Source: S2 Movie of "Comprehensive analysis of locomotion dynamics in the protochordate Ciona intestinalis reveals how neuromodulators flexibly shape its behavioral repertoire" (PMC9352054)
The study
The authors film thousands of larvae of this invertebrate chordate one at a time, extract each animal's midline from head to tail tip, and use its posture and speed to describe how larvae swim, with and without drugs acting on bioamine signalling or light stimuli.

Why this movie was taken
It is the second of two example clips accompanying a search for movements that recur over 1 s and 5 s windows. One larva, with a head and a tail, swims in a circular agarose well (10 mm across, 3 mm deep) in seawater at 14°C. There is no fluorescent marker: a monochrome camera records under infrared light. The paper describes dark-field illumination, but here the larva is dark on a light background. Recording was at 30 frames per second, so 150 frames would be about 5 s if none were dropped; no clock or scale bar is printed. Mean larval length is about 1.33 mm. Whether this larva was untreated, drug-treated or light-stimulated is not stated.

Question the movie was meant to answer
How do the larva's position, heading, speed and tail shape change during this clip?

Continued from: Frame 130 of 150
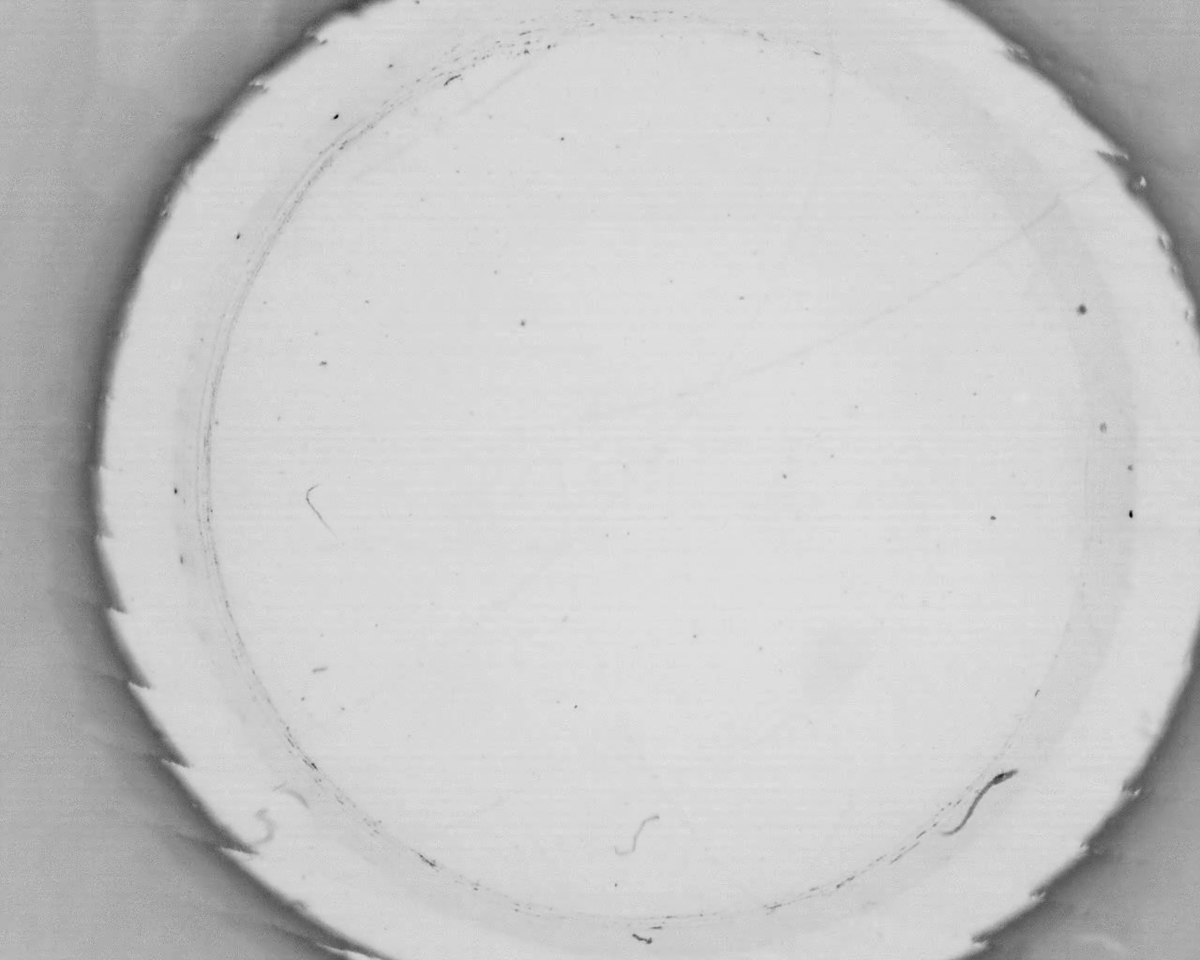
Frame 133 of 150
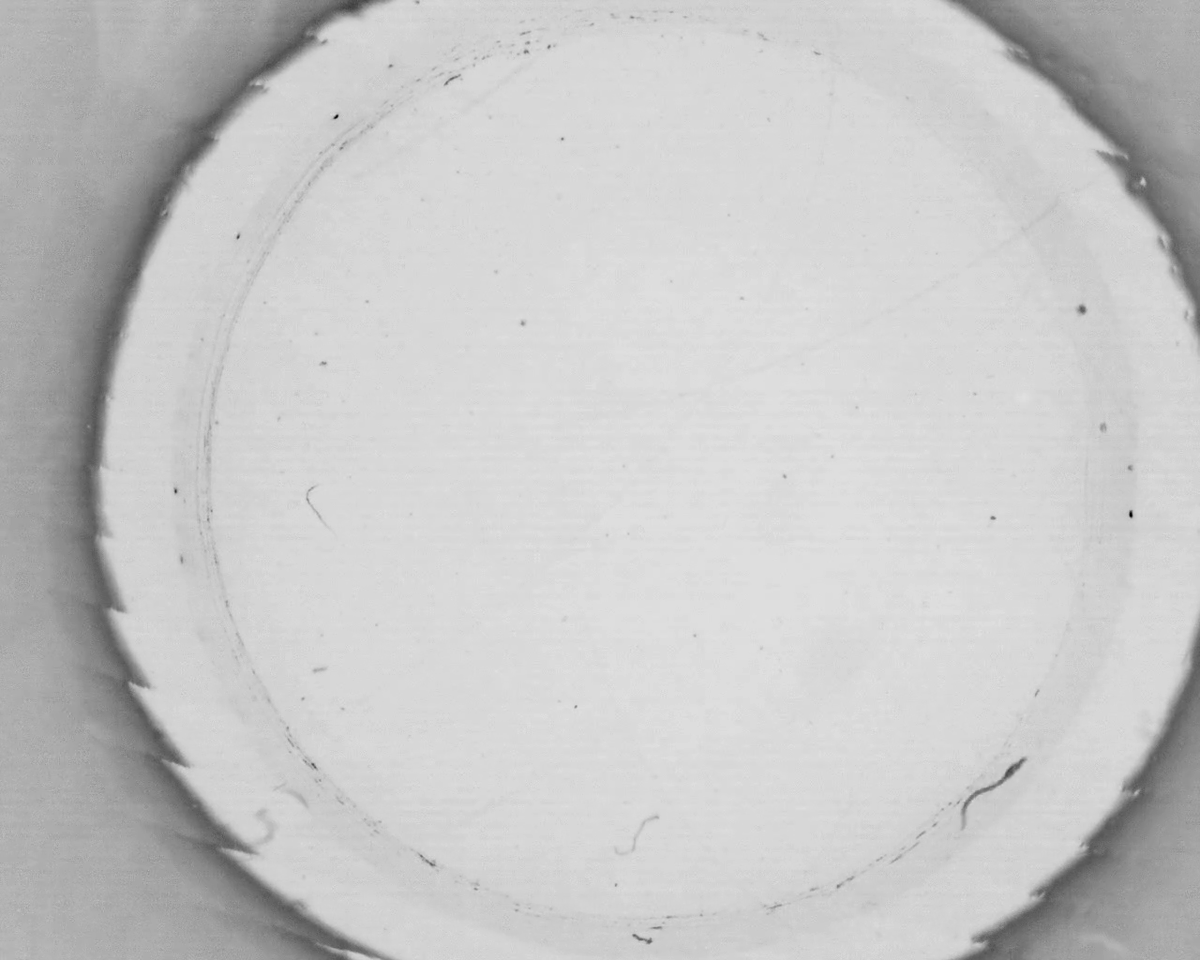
The motor ganglion has regained its even rhythm after the extra centre-side frame. Over 100 ms, the tail's bends reverse at every frame: the rear of the tail hooks wallward, then deeply toward the centre, then wallward again less deeply. Twice, a wall-side bend just behind the trunk is followed one frame later by one nearer the tip, as expected if contraction passes tailward, though this sampling still cannot prove it. The break at frame 129 was therefore brief, and whether it was neural or a timing effect stays open.

The larva gains roughly 0.12-0.15 body lengths along the rim, about its pace before the break, with the largest share in the second step; the first step is still short of that pace. Its trunk turns about 12-15 degrees toward the centre, almost all in the second step, and does not swing back in the third, leaving it within about 10 degrees of the rim's direction. This undoes part of the wallward swing at frame 130, supporting recoil there. A stronger centre-side contraction or wall guidance could explain the realignment.

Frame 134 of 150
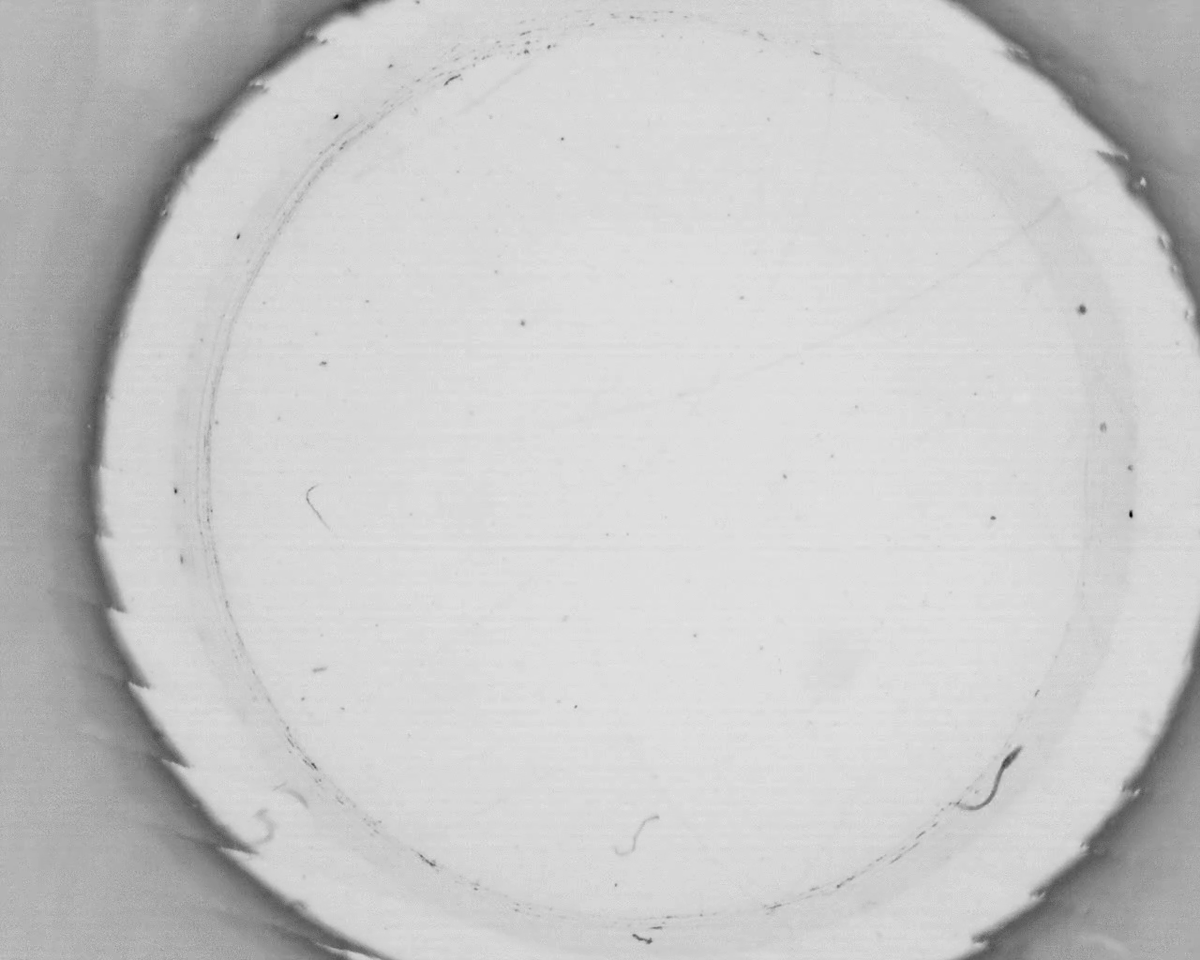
The larva's motor ganglion keeps the swimming beat going, with the dominant tail bend switching from the wall side to the centre side in 33 ms. The rear of the tail, hooked wallward one frame ago, now hooks strongly toward the well's centre. The front of the tail had only a slight centre-side bend, and a slight wall-side bend now sits behind the trunk. This fits the centre-side contraction spreading tailward as the wall-side band starts its next turn, although the sampling still cannot prove the direction.

The snout and tail tip both swing centreward while the middle of the tail moves wallward, as expected when a free body bends and its ends recoil. The trunk turns roughly 15 degrees toward the centre, bringing it close to the rim's direction. The body as a whole gains about 0.06-0.08 body lengths along the rim and shifts only about 0.02 toward the centre, so the larger centreward movement of the snout is mostly rotation. Recoil probably explains much of this, but since the previous stroke did not turn the trunk back, some real steering remains possible.

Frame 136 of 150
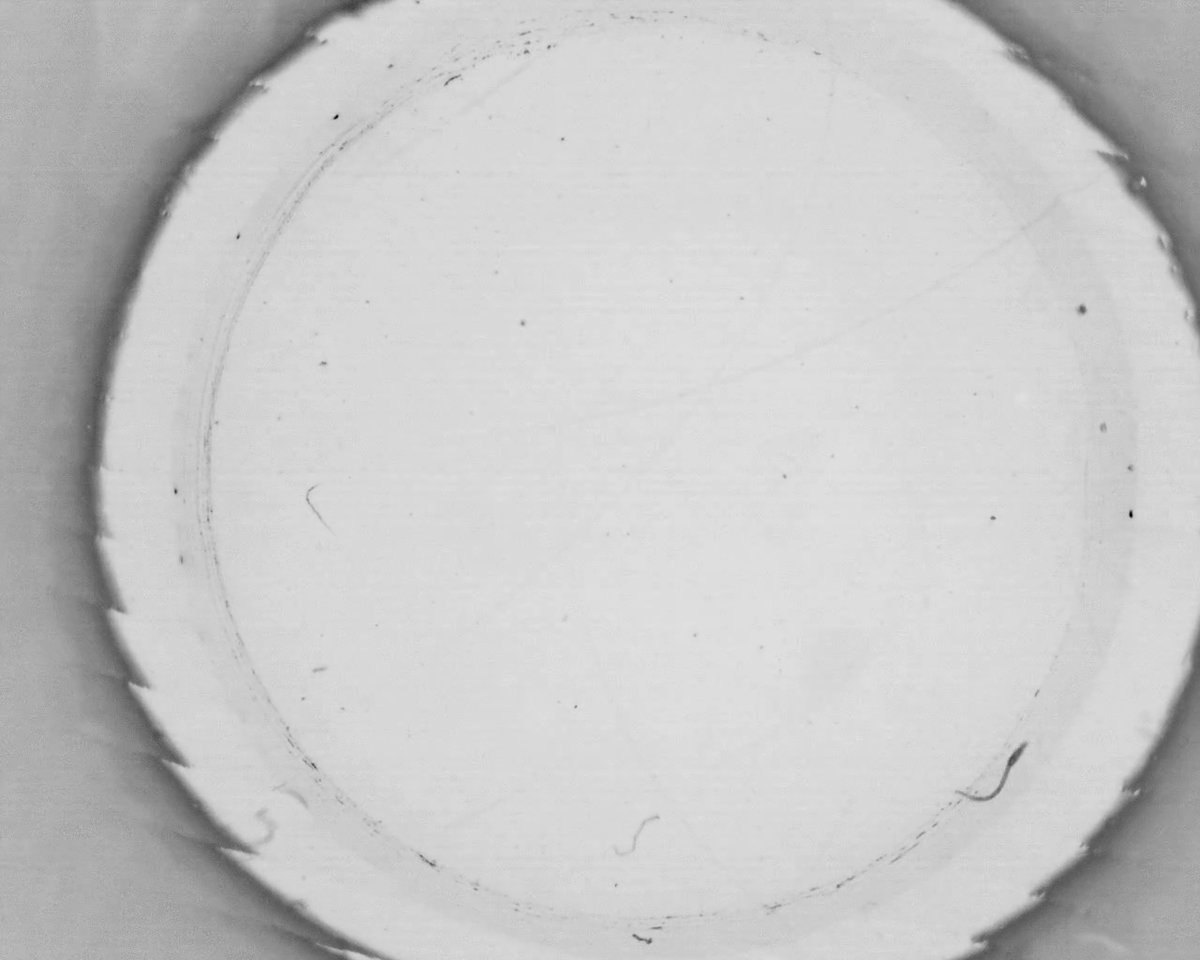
The larva completes roughly one tail-beat cycle in 67 ms, with its two muscle bands still taking turns. The rear of the tail, hooked toward the well's centre, flips into a hook toward the wall in one frame and returns centreward in the next. The trunk swings about 20 degrees wallward, then back to nearly its starting heading.

Comparing two similar postures largely separates steering from recoil. The larva has moved roughly 0.07-0.1 body lengths along the rim, close to its recent pace, with almost no net turn. Left and right strokes therefore balanced over this cycle, and the centreward swing at frame 134, which I left open as possible steering, now looks mostly like recoil.

The repeated centre-side bend sits slightly nearer the trunk than before. If bends travel tailward, the cycle was not quite complete, so the beat would run a little below 15 per second, though irregular strokes or uneven frame timing could also explain this small difference.

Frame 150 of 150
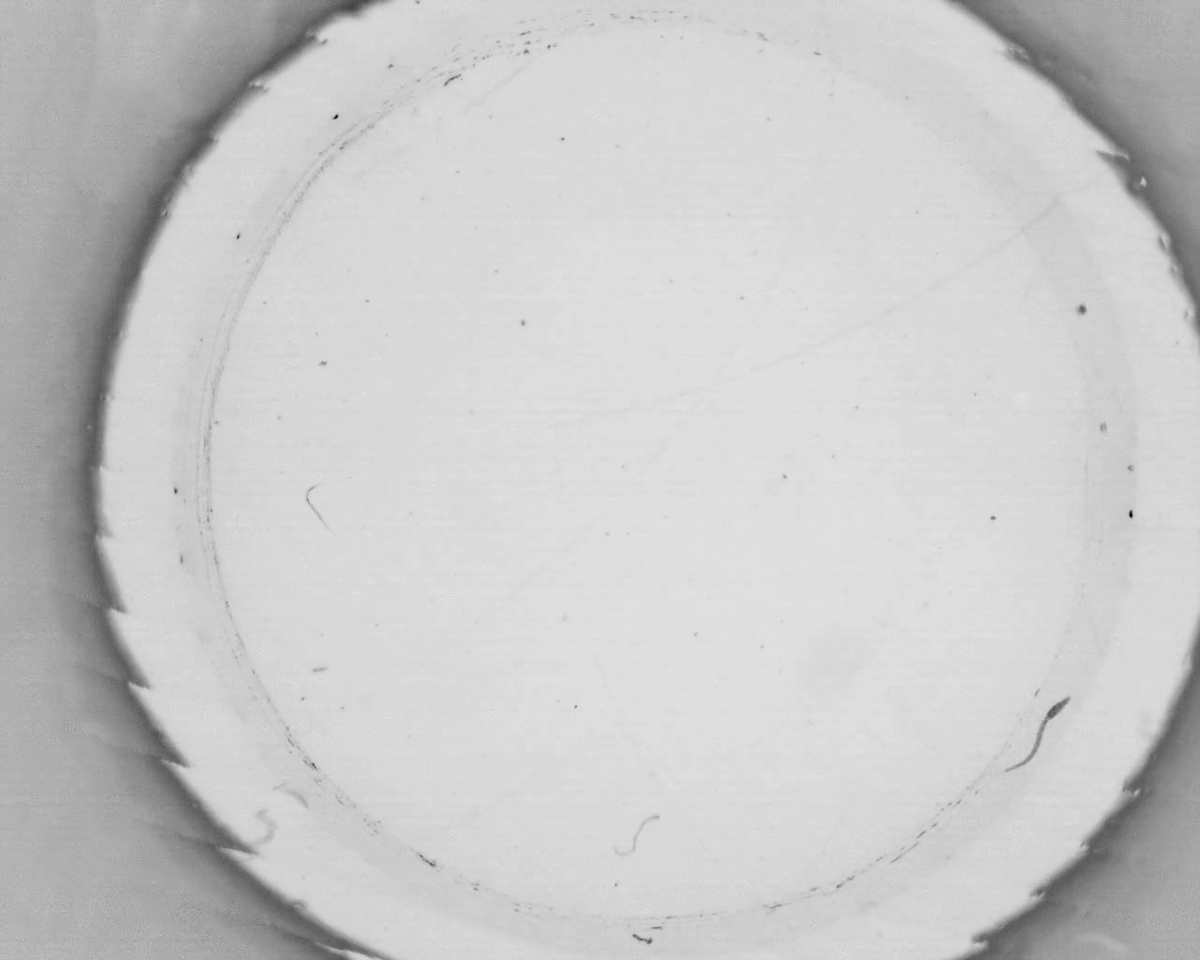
The motor ganglion keeps the swimming rhythm going to the end of the clip. Over about 0.47 s the larva gains roughly 0.6 body lengths along the rim, still well below its open-water speed. The tail bends mostly reverse at every frame, which fits continued two-frame cycles near 15 beats per second.

The trunk first swings 20-25 degrees at each reversal. The swings shrink to only a few degrees about 0.1 s before the end, then recover to about 15, and the tail ends in a shallow S. Most of that dip is probably a beat drifting slightly against the camera, but the bends themselves also become about a fifth shallower along the whole tail. Forward progress does not fall with them, so fading muscle drive is unlikely to be limiting travel; smaller but more efficient strokes could explain this.

Averaged over the strokes, the trunk points a few degrees wallward of the rim's direction, and the path edges outward by about 0.1 body lengths while still following the rim. Wall guidance or small steering corrections could keep the larva on this course, and the bout has not visibly ended.

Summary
A Ciona larva swims when motor neurons make the two tail muscle bands contract in turn. The notochord resists shortening, so each contraction bends the tail, and bends travelling tailward push water back. Earlier work reports muscle activity spreading tailward from the innervated front cells (PMC5140270).

The larva first rested for just under 1.6 s (frames 1 to 47), its tail held in a C-shape. At frame 48 the bend tightened behind the trunk, probably through contraction on the concave side, and one frame later the tail was deeply hooked. The trunk then swung back and forth with each stroke. Averaged over the strokes, its axis turned about 115 degrees toward the side of the first bend in 0.6 s, less than half of it in the opening strokes. Alternating strokes carried the larva about 1.4 body lengths, and it faced the wall by 2.2 s (frame 67). It turned along the rim by about 2.5 s (near frame 75) and followed it to the end at 5 s. Progress slowed to about 0.6-0.7 body lengths per second until 3.6 s, then recovered to about 1.3. The beat was probably 14-16.5 per second, with one irregularity at frames 129-131. The bout had not ended at the last frame.

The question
The movie answers position and heading clearly, speed partly, and tail shape partly. The larva stayed in place until frame 47, crossed to the wall by about frame 64, and moved along the rim from about frame 75 to frame 150. Its heading changed by roughly 230-240 degrees in one rotational sense: away from the wall, toward it, then along it. Speed rose from near zero to about 3 body lengths per second, almost stalled at the wall, briefly recovered during the turn, fell again to about 0.5 near frame 92, then partly recovered; depth changes are invisible from above. Tail shape went from a held C (frames 1-47), to a tight front bend and hook (48-49), to alternating S- and C-shapes (50-150). Bend depth fell toward frames 104-115 and rose again from about frame 116. Speed did not follow it: travel was slowest while the bends were deeper and picked up while they were shallowest. About two frames per beat cannot by itself prove wave direction or exclude a rate near 45 per second, though that exceeds the 10-40 per second reported for ascidian larvae (PMC2822779).

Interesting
1. The first stroke deepened the resting bend, and the larva turned toward that side. The companion clip, a startle-like bout with the resting bend on the opposite side of the body, shows the same. Resting posture may bias turn direction, through persistent muscle tone or a passive curve that favours one side. Confidence is low, from two bouts. Compare resting bend and first turn across many bouts, and image muscle calcium during rest.

2. The larva stayed beside the rim for over 2 s, its average axis a few degrees wallward. It could be sensing the wall through epidermal sensory neurons, or be trapped by hydrodynamics and repeated contact. The rim-following is certain; the cause is not. The change of speed without a matching change in bend depth hints at changing drag or contact. Vary wall curvature, film from the side, and silence or ablate those neurons.

3. The centre-side bend persisted for an extra frame at frame 129, then alternation resumed. From frame 128 to 131 both the beat and the forward travel advanced half or less of the usual amount. A dropped frame would have made both larger, so it is unlikely; a brief neural delay or frames spaced closer in time would fit. Confidence in a neural cause is low. Film at 300 or more frames per second with verified timestamps, and record motor neuron or muscle activity.

